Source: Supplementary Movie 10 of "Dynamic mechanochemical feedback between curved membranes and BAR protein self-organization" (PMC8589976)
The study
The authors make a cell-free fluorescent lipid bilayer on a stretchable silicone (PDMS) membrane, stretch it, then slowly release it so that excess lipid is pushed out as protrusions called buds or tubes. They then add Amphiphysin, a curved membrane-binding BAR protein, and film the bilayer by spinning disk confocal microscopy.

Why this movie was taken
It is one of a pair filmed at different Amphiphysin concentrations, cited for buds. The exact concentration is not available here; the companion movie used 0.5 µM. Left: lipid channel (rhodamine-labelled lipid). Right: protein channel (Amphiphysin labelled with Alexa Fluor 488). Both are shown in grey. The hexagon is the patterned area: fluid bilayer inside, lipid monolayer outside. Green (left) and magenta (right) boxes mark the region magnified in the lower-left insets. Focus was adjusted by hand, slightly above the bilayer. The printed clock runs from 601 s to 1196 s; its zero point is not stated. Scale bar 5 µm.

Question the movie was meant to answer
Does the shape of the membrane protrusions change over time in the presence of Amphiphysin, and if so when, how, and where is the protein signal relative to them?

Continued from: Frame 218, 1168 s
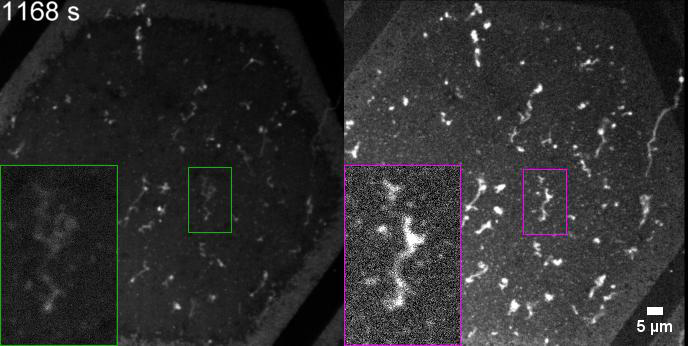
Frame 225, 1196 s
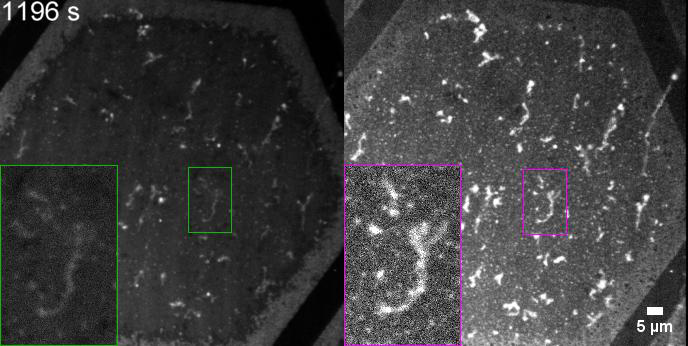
The tubes end the movie still flexible, anchored and coated with Amphiphysin, with no clear growth over these 28 s. In the magnified region the stem keeps its anchor while its outer part changes from a T to several arms, a compact blob, a Y, a loop and finally a hook with a forked end. Because the arms repeatedly meet about 8-11 µm along the stem, a branched or entangled tube now seems likelier than chance folding, although the closed loop at 1192 s could still be a crossing.

The uppermost bud compacts, then unfolds at 1192 s into a curved tube about 5 µm long, strengthening the case for delayed elongation. The next bud below it, a compact dot early on, now appears as a short rod about 2 µm long in several frames, so it may be following; smaller buds there show no clear tube.

The tube near the right border straightens at 30-35 µm, with a round spot at its far end that is bright in both lipid and protein, so probably a remaining head. Overall, Amphiphysin marked buds before they visibly elongated and lined the later tubes, consistent with slow, uneven protein-driven tubulation, though without a protein-free control here the cause remains inferred.

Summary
A supported lipid bilayer, compressed by releasing stretch, stores its excess area in buds and tubes. Amphiphysin binds this membrane and, in other systems, assembles cooperatively into scaffolds that favour narrow tubes (PMC4614383).

At 601 s, Amphiphysin already marked compact round buds, while some larger protrusions were rod-like or irregular. For about 60 s, the larger protrusions flexed reversibly without clear growth. The largest bud in the magnified region showed a first tail at 665 s and a stalk about 2 µm long by 709 s. Its head swung around a fixed anchor as the Amphiphysin-lined tube lengthened to about 6 µm (801-811 s), 10 µm (875 s), 14 µm (920 s) and 17 µm (952 s). Meanwhile the head shrank: its in-focus lipid fell by about 60% between 777-791 s and 920-948 s. It was last clearly seen around 948 s.

A tail showed near the right border from 881 s, similar tubes became clear elsewhere from 928 s, and by 1168 s they occupied much of the hexagon. At 1196 s, flexible tubes coexisted with many small buds. The tubes form without cells or an energy source, probably through protein binding.

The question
Yes: some round buds elongate into Amphiphysin-lined tubes. The 601, 709, 825, 948 and 1196 s frames show this best. Elongation is slow and uneven: one bud has a stalk by 709 s, tubes are widespread by 1168 s, and the uppermost neighbouring bud turns slightly oblong around 1040 s and plainly elongates at 1132-1192 s. Amphiphysin is on the buds before visible elongation, then along the stalks and tubes, with weaker signal on flat bilayer.

The movie answers clearly for shape and location, but partly for timing and cause. The clock's zero is unstated, tilting and refocusing distort length, and this movie has no protein-free control. In the paper's protein-free Supplementary Movie 3, protrusions instead round up into buds over about 1500 s, which supports a role for the protein. The protein background nearly doubles at 916-928 s, even over the uncoated gap, so late brightening cannot be read as binding alone.

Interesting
1. Remodelling is selective: the largest bud in the region stalked first, the next largest followed over 300 s later, and most small ones stayed round. Bud area or protein supply may set a threshold. The difference is clear, the size rule tentative. Test by relating initial bud area and protein density to onset across many buds and concentrations.

2. A head and stalk coexisted for over 200 s, at 773 s Amphiphysin relative to lipid was higher on the stalk, and the head lost lipid as the tube grew while a neighbouring bud did not dim. The protein may nucleate at the neck and draw lipid from the head. The transfer is well supported, but whether it supplies all the tube is unknown. Test with fast volumetric imaging, checking that tube gain matches head loss, and photobleaching to see whether bilayer lipid also feeds the tube.

3. Late structures look forked, with arms meeting repeatedly at one place on the stem (1148-1196 s). This could be branching, entanglement or attachment between tubes; I am unsure which. Test with correlative electron microscopy and by bleaching one arm to see whether lipid exchanges through the junction.

